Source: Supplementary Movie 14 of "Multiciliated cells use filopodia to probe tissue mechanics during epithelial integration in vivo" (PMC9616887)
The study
The authors film living Xenopus laevis embryos (about neurula stage 13) to study how precursors of multiciliated cells (MCCs), which start in a deeper layer, interact mechanically with the overlying superficial epithelium of goblet cells.

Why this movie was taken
It follows the motor protein myosin II in MCCs and goblet cells with no myosin perturbation described. Both cell types express SF9-3xGFP, an intrabody that reports active non-muscle myosin II (magenta). MCCs also express the F-actin marker LifeAct-RFP from the MCC-specific α-tubulin promoter (green). The view appears to be an orthogonal (XZ) side projection of confocal stacks, as in the related figure, with the outer surface apparently at the top. Panels, judged from the colours: left, composite; middle, myosin II alone in a fire colour scale; right, F-actin alone in grey. The printed clock runs from -18 to 3 min, roughly 30 s per frame; what time zero marks is not stated. Scale bar 10 µm.

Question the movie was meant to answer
Where is myosin II signal found in an MCC and the overlying cells, and does it change over time relative to F-actin?

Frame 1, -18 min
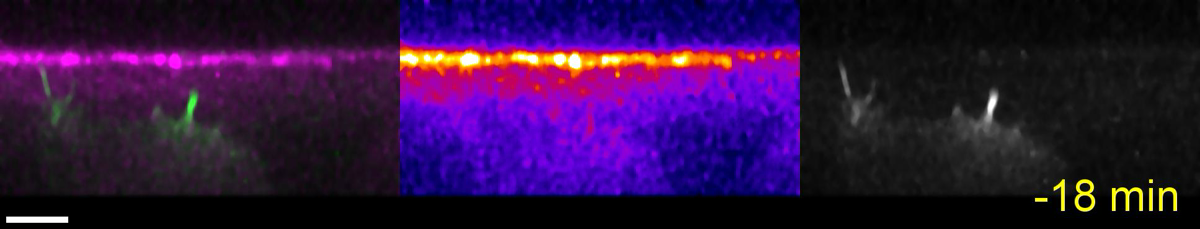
This is the two-layered embryonic skin of *Xenopus*, where a multiciliated cell (MCC) precursor born in the deeper layer must move up and insert between the superficial goblet cells. Goblet cells are sealed together apically, and in such epithelia actomyosin pulls on their junctions and cortex, so the sheet is under tension. The MCC extends actin-rich protrusions toward this sheet. From other work, MCCs probe the mechanics of the overlying junctions, remodel them into high-order vertices of raised tension and anchor there (PMC12274442). The movie asks where active myosin II could generate force: in the goblet cells, the MCC, or both.

At -18 min the MCC has not inserted, and its leading side lies about 8 µm below the goblet cells' apical myosin band. LifeAct marks a dim, domed leading side bearing a bright, stout protrusion about 5 µm long, whose tip stops about 5 µm short of that band. A thinner protrusion to one side, from this MCC or a neighbour, reaches to within about 1 µm. Active myosin is concentrated in the superficial band, presumably the goblet cells' apical cortex and junctions, where brighter foci may be junctions or vertices cut in cross-section. Myosin is far weaker below: the protrusion's shaft shows none above its surroundings and its base only a slight excess, so the MCC shows no clear myosin enrichment yet.

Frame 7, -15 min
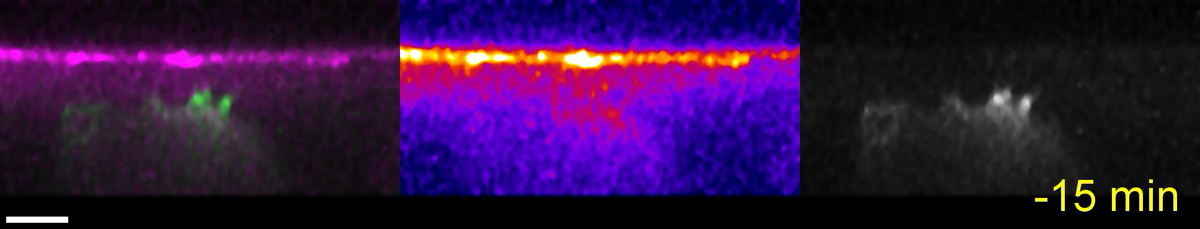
The MCC withdraws one set of protrusions and builds another within about three minutes, and in doing so brings its leading edge closer to the goblet cells, so probing is accompanied by net advance. The stout protrusion shortens toward its base and is gone by about -16.5 min, leaving a low, dim actin edge about 7-8 µm below the apical band; the thin lateral ones also disappear. Actin then reassembles at the leading side, first in patches, then as a rounded swelling about 5 µm wide containing several bright foci, and now as short, blunt projections, about 4-5 µm below the band. New actin polymerization probably drives this, with the foci perhaps bundles seeding filopodia, though some protrusions could simply have tilted out of the section. The MCC has still not reached the surface.

Active myosin stays highest in the goblet cells' apical band, with long-lived foci. Faint myosin spots now recur near the protrusion bases, but remain close to noise, so this first advance of roughly 3 µm happens with little detectable myosin at the MCC's leading side. The brightest LifeAct rod had no matching myosin rod, arguing against simple bleed-through. The spots could also partly belong to overlying goblet cells.

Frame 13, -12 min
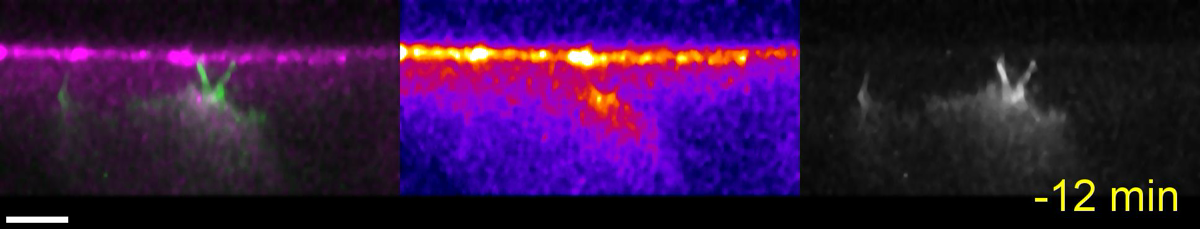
The MCC launches a second round of probing, and this time active myosin builds up beneath the protrusions. Its blunt projections first subside to low actin foci by about -14 min. Finger-like filopodia then extend over roughly 1.5 minutes, probably by bundled actin polymerization. By -12.5 min the brighter one has reached the level of the goblet cells' apical band, about 2 µm beside its brightest myosin focus, and by -12 min two filopodia about 5-6 µm long splay from a shared actin-rich base. The tip overlaps the band in this side view, but whether it adheres is unresolved. A separate thin protrusion also reappears to the side. The cell's shoulders have risen by about 2 µm behind the filopodia.

Myosin near the base, previously close to noise, becomes a patch from about -14 min and brightens sharply at -12.5 min, trailing down the MCC's sloping shoulder. The filopodial shafts are no richer in myosin than their surroundings, so bleed-through is unlikely. The other bright apical focus, with no MCC dome beneath it, has no such patch, which favours an MCC cortical pool that could anchor filopodia or pull on them; adjoining goblet-cell membrane is not excluded. The apical band stays strong.

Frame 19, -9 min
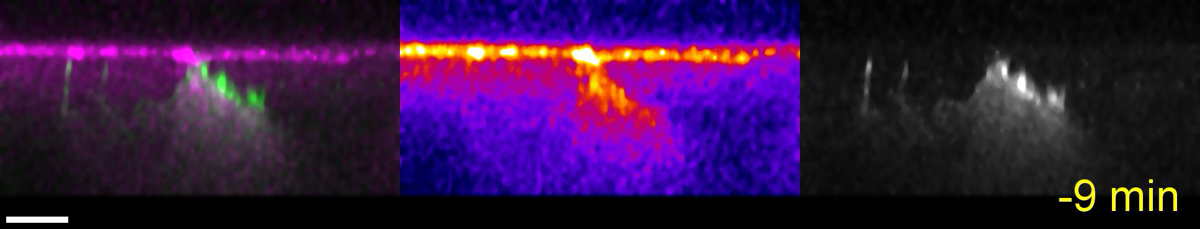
The MCC shifts from reaching with two long filopodia to wedging its leading side up toward the goblet-cell layer. The paired filopodia thicken, then by about -11 min collapse into a broad actin-rich peak directly beneath the brightest apical myosin focus, its top within about 1 µm of the band, and hold it there. The dim cell body fills in behind, its far shoulder climbing about 2-3 µm since -12 min while the opposite shoulder drops, so the front becomes a sloping wedge. Short projections keep forming and shrinking along that slope. The focus may mark a goblet-cell junction where the MCC has a foothold, but attachment is not resolved, and no opening shows.

Active myosin extends along the same slope and around -10.5 to -10 min joins the apical focus, forming a streak about 10 µm long, before the link thins. It now overlaps the central actin peak but is smoother than the separate flanking spikes, suggesting myosin in the MCC cortex, perhaps pulling the body upward; abutting goblet-cell membrane remains possible. To the side, a thin protrusion lengthens to about 8-9 µm and reaches the band near another bright myosin focus from about -10.5 min. No lasting myosin patch forms there, so filopodial approach alone does not bring the pool with it.

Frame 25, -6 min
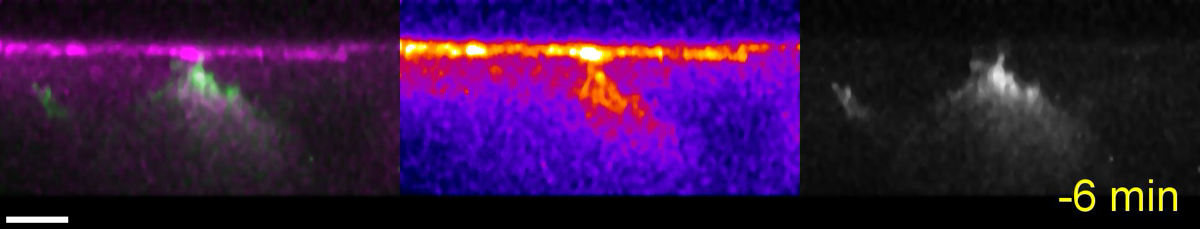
The MCC holds its position under the same apical myosin focus and rebuilds its protrusions there, concentrating actin into one central point. The separate spikes along its shoulder first merge into an actin cap, then fan out by about -7 min as thin filopodia on both flanks. Within the next half minute, actin gathers into a bright upright rod about 4-5 µm long that reaches the goblet-cell band, and by -6 min it has become a cone with a fine tip just below it. The body gains no clear height, so this looks like reorganised probing, perhaps at a foothold, rather than entry.

The myosin patch partly separates from the apical focus around -8.5 to -7.5 min, then rejoins it, most strongly at -6.5 min, through a narrow neck overlapping the rod. As in the central peak earlier, and unlike the first thin filopodia, this actin carries myosin, which could mean local pulling, although adjoining goblet-cell membrane or some bleed-through remains possible. The apical band stays flat, so no deformation shows. The lateral protrusion shortens and drops away from the surface, suggesting that contact there, if any, did not last, while another thin protrusion appears briefly on the opposite side around -7.5 min.

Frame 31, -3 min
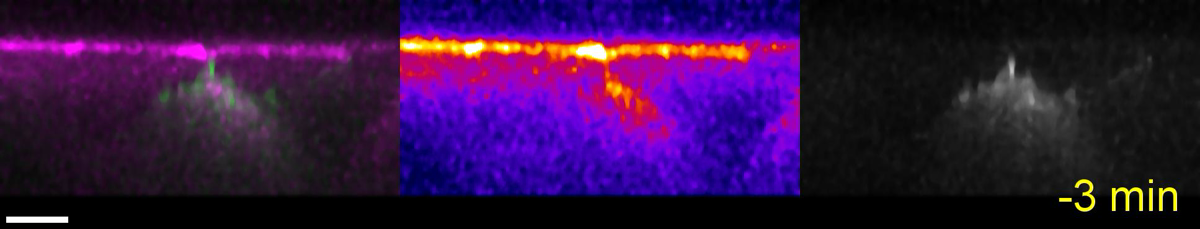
The MCC runs another probing cycle under the same goblet-cell myosin focus, fanning out and then narrowing to one filopodium, and this time its leading edge backs away from the sheet. By about -5.5 min its actin cone has opened into a bright crown of spikes roughly 12 µm across, probably a burst of polymerization. Within about a minute the crown subsides into a broad dome, then a row of short, dimmer spikes. By -3 min the flanks have faded, leaving a thin, upright spike about 3 µm long just below and beside the focus, on an edge that has sunk about 2 µm since -5.5 min. The surviving spike may keep a link to this site during the retreat, but attachment remains unresolved.

Active myosin briefly arches over the dome around -4.5 min, supporting a cortical MCC pool, then shrinks to roughly two thirds of its earlier area on one shoulder, joined to the apical focus by a fine neck. This one-sidedness beneath a more symmetric actin dome argues against simple bleed-through, but also keeps a goblet-cell lateral membrane plausible. The earlier lateral protrusion fades, while a faint one shows on the opposite side.

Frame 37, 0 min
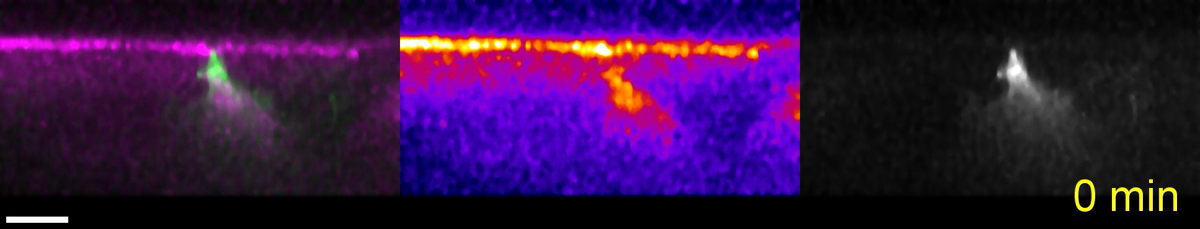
The MCC completes its retreat, then drives a single narrow actin cone back up to the same goblet-cell site. The spike first breaks into short projections, and by about -1.5 min only low, beaded actin remains along one shoulder, with the leading edge about 4 µm below the apical band, its lowest since the filopodia first reached the sheet. A bright focus then forms there and grows within about a minute into a dense cone roughly 5 µm tall. Its tip rises about 3 µm to the apical band beside the focus, while the flanking projections largely disappear. The body in this section also narrows, from about 20 to 15 µm across at 10 µm depth, so the cell now meets the sheet as a slim wedge. Probably actin assembly is being focused at a favoured foothold. Earlier filopodia and peaks reached just as high, so this is a renewed approach rather than a clear break with probing; time zero may mark it, but contact is unproven and no opening shows.

Active myosin loses its link to the apical focus as the protrusions subside and reaches its smallest area since -12.5 min, then strengthens and moves up beneath the cone. It overlaps the cone's base and trails down one shoulder with the narrowed body; a gap still separates it from the focus at 0 min, bridged mainly by the actin-rich tip. That suggests contraction behind a polymerizing tip, although goblet-cell lateral membrane could contribute. The apical focus looks slightly weaker, within its usual flicker.

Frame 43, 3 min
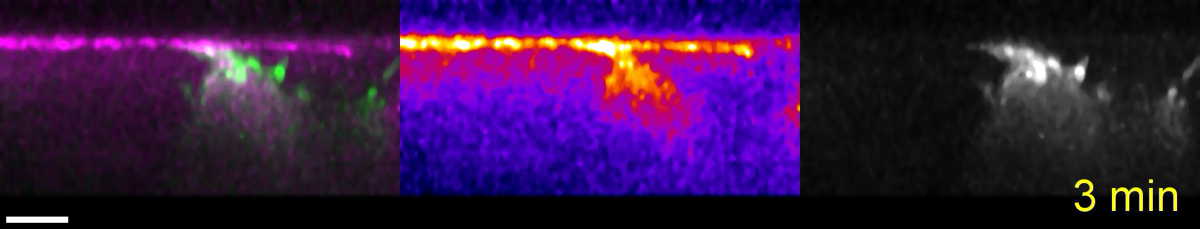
The MCC turns its narrow thrust into a broad front that comes to lie at the level of the goblet cells' apical band, consistent with wedging and perhaps the start of entry. The cone itself dims within about 30 s but its tip stays within about 1 µm of the band. Blunt actin lobes then erupt on both sides of it and merge by about 2 min into a wide cap, with the dim body filling in beneath. Actin overlaps the full depth of the myosin band along about 5 µm by 2 min and 7-8 µm by 3 min, where earlier protrusions overlapped it along less than 3 µm. By 3 min the cap's leading edge flattens and sends a tapered extension several micrometres along the band. The MCC may be spreading just under the goblet cells' apical surfaces or entering a junction; this side view cannot separate these, and no opening shows.

Active myosin regains a firm link to the apical focus by about 1.5 min, and by 3 min its neck and patch have broadened behind the actin-rich edge, the patch to nearly twice its area at 0 min. Its widening with the body favours a contractile MCC cortex, probably supporting the push, though goblet-cell lateral membrane may still contribute. The apical band persists without clear deformation. To the side, a spiky actin structure, probably a neighbouring MCC, appears around 2 min and extends upward.

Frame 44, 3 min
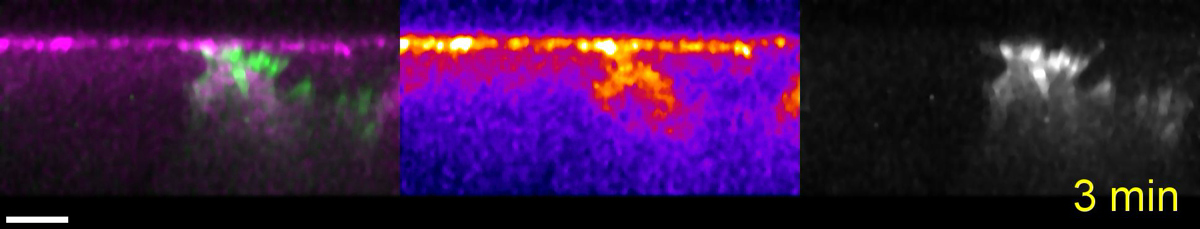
The MCC keeps its broad front at the level of the goblet cells' apical band, but the thin extension it sent along the band has largely withdrawn within this last step, so that reach was probing, not committed spreading. Its lobes reorganise into a flat-topped crown of short actin spikes about 14 µm wide, of which the central 7-8 µm still overlaps the apical band. An oblique filopodium extends from one flank, and a bright actin wedge tapers back into the cell, perhaps a filopodial root. The neighbouring protrusions are more diffuse and sit mostly lower.

Active myosin stays linked to the apical focus, but below it the patch now forks into arms spanning roughly the crown's width. The outer spikes are myosin-poor, favouring polymerization in front of a contractile MCC cortex, although goblet-cell lateral membranes could contribute. The apical band remains flat and continuous, so the movie ends with the MCC's front meshed with the goblet cells' apical level; whether it has gained any free surface cannot be told from the side, and completed insertion is not shown.

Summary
The MCC precursor lies beneath goblet cells whose apical, myosin-rich cortex and junctions probably hold the sheet under tension. It probes this sheet with cycles of actin assembly and withdrawal, and its front advances, retreats and advances again. At -18 min it carries a stout protrusion that stops about 5 µm short of the goblet-cell band, and active myosin is weak below that band. Protrusions collapse and regrow by -15 min, while the leading edge rises from about 8 to 4-5 µm below the band. By -12 min paired filopodia reach the band from a base where active myosin has accumulated. By -11 min an actin-rich front sits within about 1 µm of the band, and its myosin patch joins a bright apical focus around -10.5 min. The MCC holds there until about -5 min, alternating between spikes, cones and crowns, then sinks to about 4 µm below the band by -1.5 min as its myosin patch shrinks. Actin gathers into one cone reaching the band at 0 min, then broadens into a front about 14 µm wide, 7-8 µm of which overlaps the band by 3 min, with myosin behind and partly overlapping it. This suggests a shift from probing toward wedging or early entry, perhaps at a junction, but the goblet-cell band stays continuous and completed insertion is not shown.

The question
The movie answers this partly. Active myosin is strongest in the goblet cells' apical band throughout, with persistent foci. A second pool, scarcely above noise at -18 min, becomes a clear patch at the MCC's leading side from about -14 min. It grows to about -9 min, shrinks to roughly half by -1.5 min and is largest at 3 min. It follows how close the leading edge is to the sheet (correlation about 0.9) and, slightly less tightly, total protrusive actin (about 0.8), with no lead that 30 s frames can resolve. It spares the first thin filopodia but overlaps later central peaks and rods, and links to the apical focus around -10.5 min, -6.5 min and after 1.5 min. The study titles this movie as myosin II recruitment to the leading edge of integrating MCCs. Two observations fit that: no lasting pool lies under the other bright apical focus, and the pool changes with the MCC's dome. Because both cell types express the reporter, a side view still cannot exclude adjoining goblet-cell membrane. Force and contact were not measured.

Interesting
1. The apical focus above the MCC is already bright at -18 min, before the close approach. The MCC may be drawn to a pre-existing myosin-rich junction, even though MCCs are known to remodel junctions into high-order vertices and anchor there (PMC12274442). Confidence is moderate for the timing, low for selection. Test: label junctions, score many MCCs against randomised positions, and ablate chosen vertices.

2. Myosin often favours one shoulder while actin and the dim body are more symmetric (-6 and -3 min). This could reflect a polarised MCC cortex that steers entry, or one goblet-cell lateral membrane. Confidence in the asymmetry is moderate, in its owner low. Test: express the myosin reporter only in MCCs, then only in goblet cells, with a membrane marker and full 3D views.

3. The first advance of about 3 µm, before -15 min, occurs with almost no myosin below the band, whereas close engagement with the sheet coincides with the patch and retreat with its shrinkage. Polymerization may suffice for approach, with myosin recruited on engagement and perhaps helping to hold it. Confidence is low from one cell. Test: image faster to measure lags across cells, and inhibit myosin acutely in MCCs alone; the study's companion movie is titled as myosin II downregulation blocking junction remodeling and integration, but does not show which step of approach depends on it.

